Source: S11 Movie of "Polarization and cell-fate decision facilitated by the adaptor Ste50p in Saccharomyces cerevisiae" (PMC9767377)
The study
The authors expose Saccharomyces cerevisiae to the mating pheromone α-factor, which can make cells arrest in G1 and grow a mating projection called a shmoo, although not every cell does so. They follow single cells by time-lapse microscopy to study where Ste50p, an adaptor in the pheromone signalling pathway, is found and how much of it there is.

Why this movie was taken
It is one of a set of single-cell movies used to compare Ste50p level with cell shape over time. The yeast lack their own STE50 and BAR1 and carry a low-copy plasmid with GFP-tagged STE50 under its natural promoter. They are in 2 µM α-factor. Left panel: Ste50p-GFP fluorescence, apparently in a false-colour intensity scale (black/grey low, red, yellow, white high; scale not stated). Right panel: the same field in DIC, showing cell outline. The paper gives 10 min intervals for 8-12 h; no clock or scale bar is printed.

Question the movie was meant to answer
Does the amount of Ste50p-GFP in a single cell change during pheromone exposure, and how does that relate in time to any change in cell shape?

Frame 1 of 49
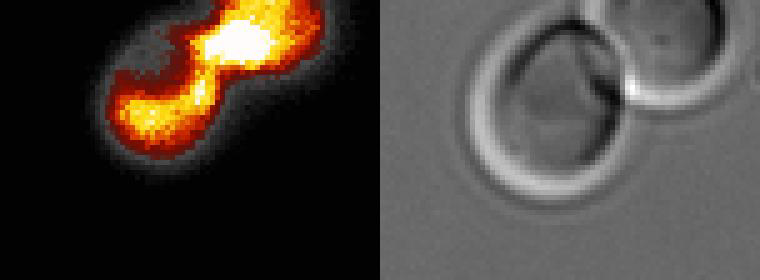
Two budding yeast cells sit side by side in α-factor, and the fully visible one is still a smooth ovoid with no mating projection. α-Factor is known to bind the receptor Ste2p and free Gβγ, which recruits the scaffold Ste5p and the kinase Ste20p. Ste20p then switches on the kinase cascade Ste11p, Ste7p, Fus3p/Kss1p. Ste50p binds Ste11p and, through its other end, helps tether it near Cdc42p at the membrane, where Ste20p can reach it. The outputs are mating-gene transcription, G1 arrest and polarized growth into a shmoo. Without Bar1p, the cells cannot degrade the pheromone by that protease, so the stimulus should persist. Ste50p-GFP is the only Ste50p present, so its brightness reports the working pool.

At this point Ste50p in the followed cell fills the cytoplasm as a crescent around a dim region, probably the vacuole, with no clear cortical patch. In the partly visible neighbour, Ste50p is concentrated just across the junction, while the rest of that cell is about as bright as the followed cell, so the neighbour gives no sign of a larger overall pool. The junction could be a mother–daughter neck, where a local concentration might mark a recent division site, or simple contact; one frame cannot tell. The test is whether Ste50p changes before, with or after any change in shape.

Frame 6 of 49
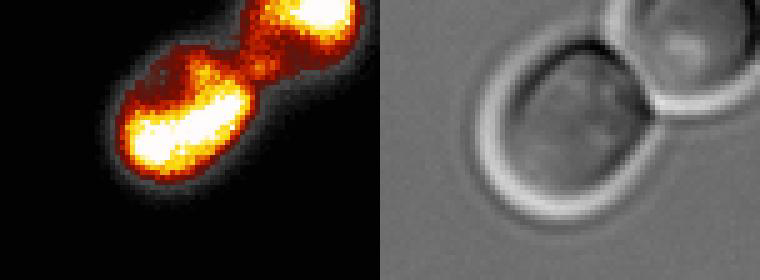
The ovoid cell is building up Ste50p while it lengthens toward its junction with the neighbour. After an initial dip shared with the neighbour, Ste50p-GFP recovers only partly until frame 4, then climbs clearly over the last two intervals, about 20 min at the stated rate. The bright cytoplasm also widens as the dim, probably vacuolar, region shrinks. New synthesis outpacing turnover could explain this, but the movie cannot separate that from slower degradation or delayed GFP maturation, nor attribute it to pheromone without an untreated control.

Focus or illumination may explain the early dip. A simple lamp change would not explain the later rise, because the signal at the junction fades while both cell bodies brighten. In the neighbour, Ste50p forms a compact spot beside the junction in frames 2–5 and loses it by frame 6, possibly a remnant of a division-site or polarity patch.

The followed cell's Ste50p remains cytoplasmic, without a distinct cortical patch. The cell is about a seventh longer than at frame 1 but no wider, and its contact edge becomes angular. This one-ended growth starts by about frames 3–4, so it is no later than the Ste50p rise. It may be early polarized growth or growth shaped by contact; no shmoo has formed.

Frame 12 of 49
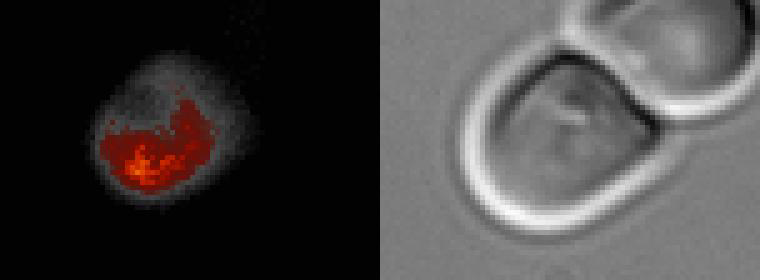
The cell sustains its raised Ste50p pool for about 50 min while drawing out the corner beside its neighbour. Ste50p-GFP fills a larger saturated area by frames 10 and 11, so synthesis probably still exceeds loss plus dilution by growth, although saturation hides the true peak. Over the same interval the cell lengthens by roughly another sixth without widening, so growth is confined to the tapering end.

The abrupt fall at frame 12 is poor evidence that Ste50p has been destroyed. Within one interval the neighbour's signal disappears almost entirely, although both cells remain intact in DIC, and this cell dims most on the side facing the neighbour. Uneven excitation or a focus fault fits better than synchronous proteolysis, but later frames must decide.

Growth at one end at constant width favours early polarized growth, which in other pheromone-treated yeast is directed by Cdc42p and actin, over general swelling, though contact with the neighbour could still help shape the corner. No distinct shmoo or cortical Ste50p patch is evident. My earlier reading of a shrinking vacuole now looks weak, because a well-defined dim region reappears at frame 11.

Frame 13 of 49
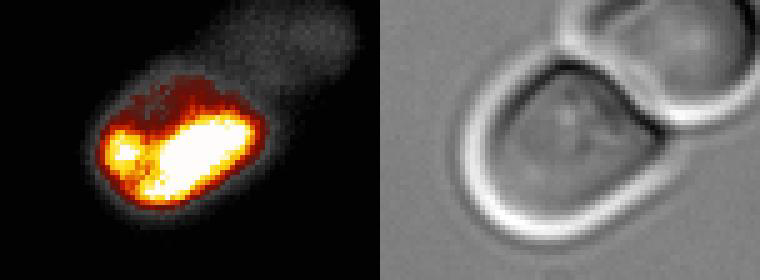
The cell has evidently kept its Ste50p pool: Ste50p-GFP returns to saturating brightness within a single interval, about 10 min at the stated rate, while the cell outline barely changes. Rebuilding so much protein and maturing its GFP that quickly is unlikely, and the neighbour regains a faint signal at the same time. This strengthens the view that the drop at frame 12 was a focus or excitation fault rather than degradation. By the same logic, the rebound is not evidence of a burst of synthesis.

Ste50p now fills a broad band of cytoplasm reaching toward the tapered corner, with a smaller bright lobe toward the opposite end and a dim, probably vacuolar, region on the other flank. The band could reflect cytoplasm displaced by organelles as easily as polarized recruitment, and it is too broad to be a discrete cortical patch. The corner has scarcely lengthened, so Ste50p is high without a clear shmoo.

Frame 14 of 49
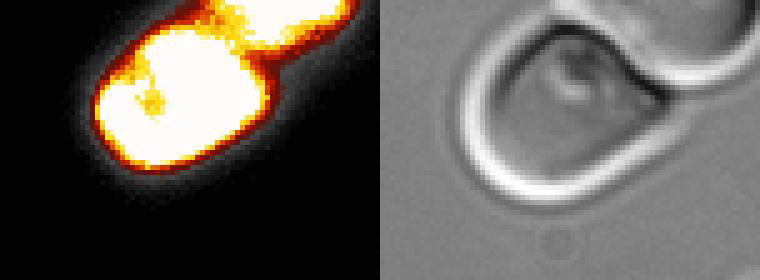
Both cells have evidently kept their Ste50p. The neighbour goes from almost no signal to saturating brightness in one interval, about 10 min at the stated rate, far too fast for new synthesis and GFP maturation. This effectively rules out destruction as the cause of the loss at frame 12 and points to uneven excitation or focus. The size of the present jump therefore cannot be read as a burst of expression. Both cells do look brighter than at frame 11, before the lapse: the neighbour is now almost fully saturated and this cell's dim flank has mostly filled. Their pools may have grown, but a shared change in recording is as likely.

Ste50p now fills nearly the whole cell, including most of the flank that was dim at frame 13, so much of that dimness was under-recording. A small unsaturated notch remains on the flank where the dim region lay at frame 11, with a less bright spot beside it, so a vacuole that excludes Ste50p could still be there, largely hidden by saturation. Any cortical recruitment would be masked too. The cell keeps its blunt, tapered corner without a distinct shmoo, so abundant Ste50p still precedes any clear projection.

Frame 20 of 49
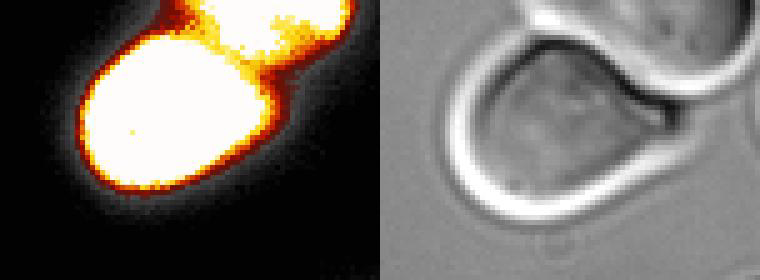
The cell keeps growing without budding while Ste50p stays high, and it is now drawing its tapered corner into a narrower tip. Over about 60 min at the stated rate, the cell lengthens by roughly a seventh while the body widens by only about 2–3%, so growth remains concentrated at the corner beside the neighbour, which sharpens into a small nub from about frame 18. Continued growth without a visible bud fits G1 arrest, although the movie shows no cell-cycle marker. The nub may be an early mating projection, probably built by Cdc42p-directed actin and secretion, and it continues the one-ended lengthening seen earlier, but contact with the neighbour could also mould it.

Ste50p fills the cytoplasm up to the base of the nub, and saturation would hide any patch at its tip. The bright area expands with the cell, so synthesis has probably kept pace with dilution by growth; whether concentration rose cannot be read. The less bright spot comes and goes, so my organelle reading is weak. Neither cell repeats the frame 12 loss. High Ste50p therefore still precedes the sharpening.

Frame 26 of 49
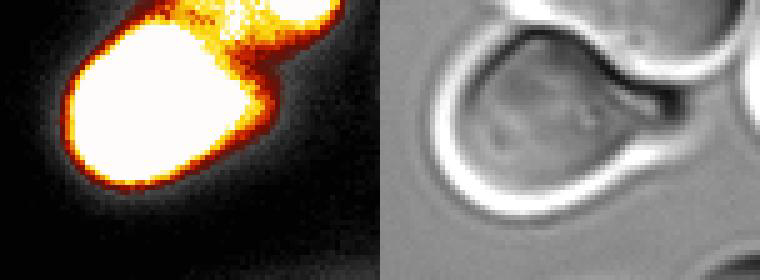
The cell is turning its tapered corner into what looks like a genuine, still short, mating projection. Over about 60 min at the stated rate, the nub lengthens past the neighbour, more slowly than over the previous hour, and by frames 25 and 26 the flank facing open medium curves inward at its base. Pressure from the neighbour would not readily hollow that free side, so this weakens the contact-moulding explanation. Growth is probably being concentrated at the tip by Cdc42p-directed actin and secretion. The broad, tapering base looks more like a shmoo than a bud.

Ste50p extends into the base of the projection as a narrowing wedge, with weaker signal at the tip. The tip's small volume could explain that, and there is no evidence of a tip patch. The body remains saturated, so the Ste50p pool is still high, but its direction is unreadable. The neighbour dims mainly at frame 26, too abruptly to claim degradation. In this cell, Ste50p accumulated before a recognizable projection, but not before the lengthening that led to it, which had already begun by the time Ste50p rose. The order therefore gives no clear case that Ste50p comes first, and order alone does not show cause.

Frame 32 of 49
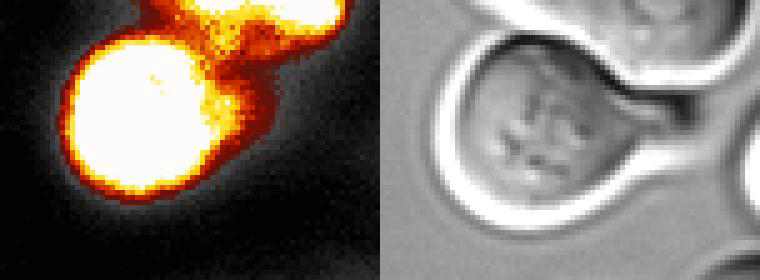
The projection persists but barely lengthens, while Ste50p-GFP withdraws from its base. Over about 60 min at the stated rate, the body enlarges slightly and the neck stays intact in DIC, so polarized growth has probably slowed. The bright wedge of Ste50p shortens from about frame 28, with a partial rebound at frame 31, leaving an almost round saturated body at frame 32.

A falling Ste50p concentration could do this, because the thin neck would drop below saturation first; the flecks of unsaturated signal in the body hint that it lies near the ceiling. However, the opposite end stays saturated, so an organelle displacing cytoplasm from the neck is also possible, as is uneven focus or excitation. The neighbour stays dim near the junction, making its frame 26 dimming more than a one-frame lapse, but that shared side keeps an optical cause plausible. Both cells become more granular, perhaps through vacuolar or vesicle changes. Ste50p shows no tip enrichment, and net loss remains unproven.

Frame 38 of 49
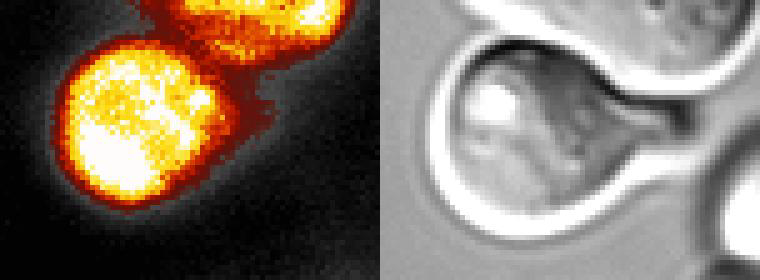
The cell now appears to be losing Ste50p while keeping its mating projection. Over about 60 min at the stated rate, saturation breaks up from frame 34, partly recovers at 36, and by 38 survives mainly in one lobe far from the projection. The outline hardly grows, so dilution explains little; reduced synthesis, degradation or both probably do. The progressive course differs from the frame 12 lapse, although the neighbour dims too, so photobleaching or focus drift remains possible.

Organelles also shape the pattern: a smooth compartment, perhaps a vacuole, becomes conspicuous in DIC on the flank where Ste50p first thins, and probably excludes it. Dimming across the rest of the body, however, makes displacement alone, which I allowed at frame 32, less likely.

The projection persists without clear lengthening or tip enrichment of Ste50p. Here, Ste50p rises during the early one-ended growth, before a recognizable projection, and declines after the projection has formed; maintaining the shape, largely set by cell wall, need not require the peak pool.

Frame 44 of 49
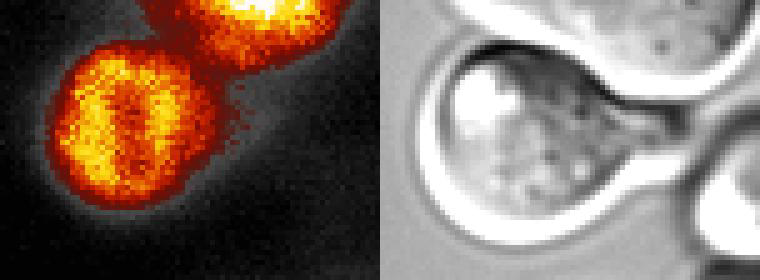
The cell continues to lose cytoplasmic Ste50p while its mating projection persists. Over about 60 min at the stated rate, the saturated lobes shrink, with some redistribution, and by frame 44 none remain. The body enlarges only slightly, so dilution cannot easily explain the loss; turnover may exceed synthesis. The visible part of the neighbour dims over the same hour, less steeply, and keeps only a small saturated core. A decline in both cells, photobleaching or focus drift could each contribute.

A dim band now crosses the body and shifts orientation between frames, perhaps a mobile organelle excluding Ste50p. It does not clearly match the smooth compartment enlarging on the flank in DIC, where Ste50p is now mostly as bright as elsewhere or brighter, so my claim that this compartment excludes Ste50p now looks weak. Growing granularity suggests vacuolar or vesicle remodelling.

The projection neither lengthens clearly nor concentrates Ste50p at its tip. A third cell advances toward it with little or no Ste50p-GFP above the surrounding glow, possibly having lost the plasmid; nothing shows mating or fusion.

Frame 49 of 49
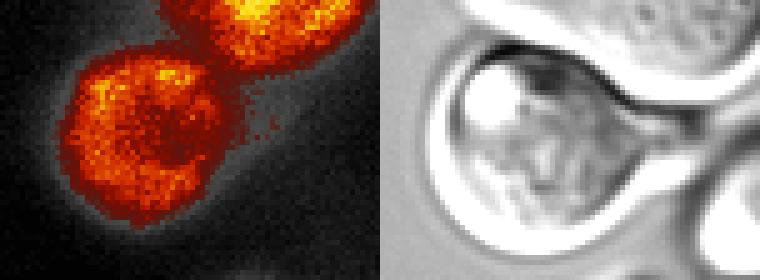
The cell ends the movie with a smaller visible Ste50p pool but its mating projection intact. Over about 50 min at the stated rate, Ste50p-GFP falls unevenly to mostly moderate levels, now below saturation and so readable. With almost no enlargement, turnover may exceed synthesis. However, the neighbour also loses its last saturated core by frames 47 to 49: both cells may be lowering Ste50p, or bleaching or focus drift may affect both.

The dim region moves from mid-cell to the projection side and widens, probably a mobile organelle or changing focal plane. The smooth DIC compartment becomes rounder, yet Ste50p stays relatively bright near it, further weakening exclusion there.

Neither tip enrichment, budding nor fusion is visible. In this cell, Ste50p accumulates before a recognizable projection, alongside the early one-ended growth that leads to it, and declines after the projection forms, so maintaining the shape apparently does not need the peak level; causation remains untested.

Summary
Known pathway work shows that α-factor acts through Ste2p and Gβγ to start the Ste11p–Ste7p–Fus3p/Kss1p cascade, with Ste50p helping to place Ste11p near Ste20p at the membrane. Times assume 10 min intervals from frame 1.

The followed cell starts as an ovoid with moderate cytoplasmic Ste50p. From the first 20–30 min it lengthens steadily toward the junction with its neighbour, at almost constant width until about 180 min. Ste50p-GFP climbs from about 40–50 min and is saturating over much of the cell by 90–100 min. The loss at 110 min and recovery by 130 min are probably optical, because both cells change too fast for destruction and resynthesis. Without visibly budding, the cell sharpens its growing corner into a nub from about 170 min and has a clear short projection by 240–250 min. The tip stops advancing at about 280 min, and later growth is a slight widening of the body. Ste50p withdraws from the projection base from about 270 min and falls unevenly across the body from about 330 min to moderate levels at 480 min. The projection persists.

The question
The movie answers partly. Ste50p-GFP in this cell appears to rise, stay high, then fall. The rise (frames 5–11) precedes the visible nub (frame 18) and the clear projection (frames 25–26), but not the one-ended lengthening that leads to them, which has begun by about frames 3–4. Ste50p thus rises during early shape change and before a recognizable shmoo. The fall (frames 34–49) comes after the projection has formed and while it persists.

The amounts are less certain: saturation hides the peak and any change in concentration during projection growth, frames 12–13 should be excluded, and both cells return brighter after that lapse than before it. The neighbour also dims late, so bleaching or focus drift could contribute to the decline. In companion movies, another shmoo-forming cell (S10) repeats the rise and fall, and its neighbour fades much earlier than it does, which argues against uniform bleaching there. However, cells said to form no shmoo (S15) also brighten and then fade, so a rise and fall alone need not mark a shmoo. Without an untreated control, a stated intensity scale or altered Ste50p dose, the movie cannot show that pheromone drives the change or that Ste50p causes the projection.

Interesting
First, the projection grows from the corner beside the neighbour. At saturating uniform pheromone, yeast can shmoo by default at the presumptive bud site [PMC3718343], and at very high doses near marks left by division, whereas at lower doses the direction is random [PMC4831791]. The very high dose here and an early Ste50p spot beside the junction, in the neighbour, would fit an inherited landmark if these cells are mother and daughter. Confidence is low to moderate, because contact could also matter. Bud-scar staining and a *bud1* (*rsr1*) deletion would test this.

Second, the projection stalls while the cell remains unbudded, and no second projection appears. Polarity may have weakened while arrest continued, though pheromone or nutrient depletion is possible. The stall is fairly certain, its cause is not. Fresh α-factor under flow, with polarity (Bem1p or Spa2p), Fus3p-activity and G1 (Whi5p) reporters, would separate these.

Third, a smooth compartment becomes conspicuous and rounder in DIC from about 350–370 min as the cytoplasm turns granular. Vacuole enlargement under prolonged arrest is plausible, with low to moderate confidence, because focus changes, the DIC image brightens through the movie, and Ste50p-GFP is not consistently excluded there. FM4-64 or Vph1p-mCherry with z-stacks, plus a viability dye, would distinguish remodelling from decline.

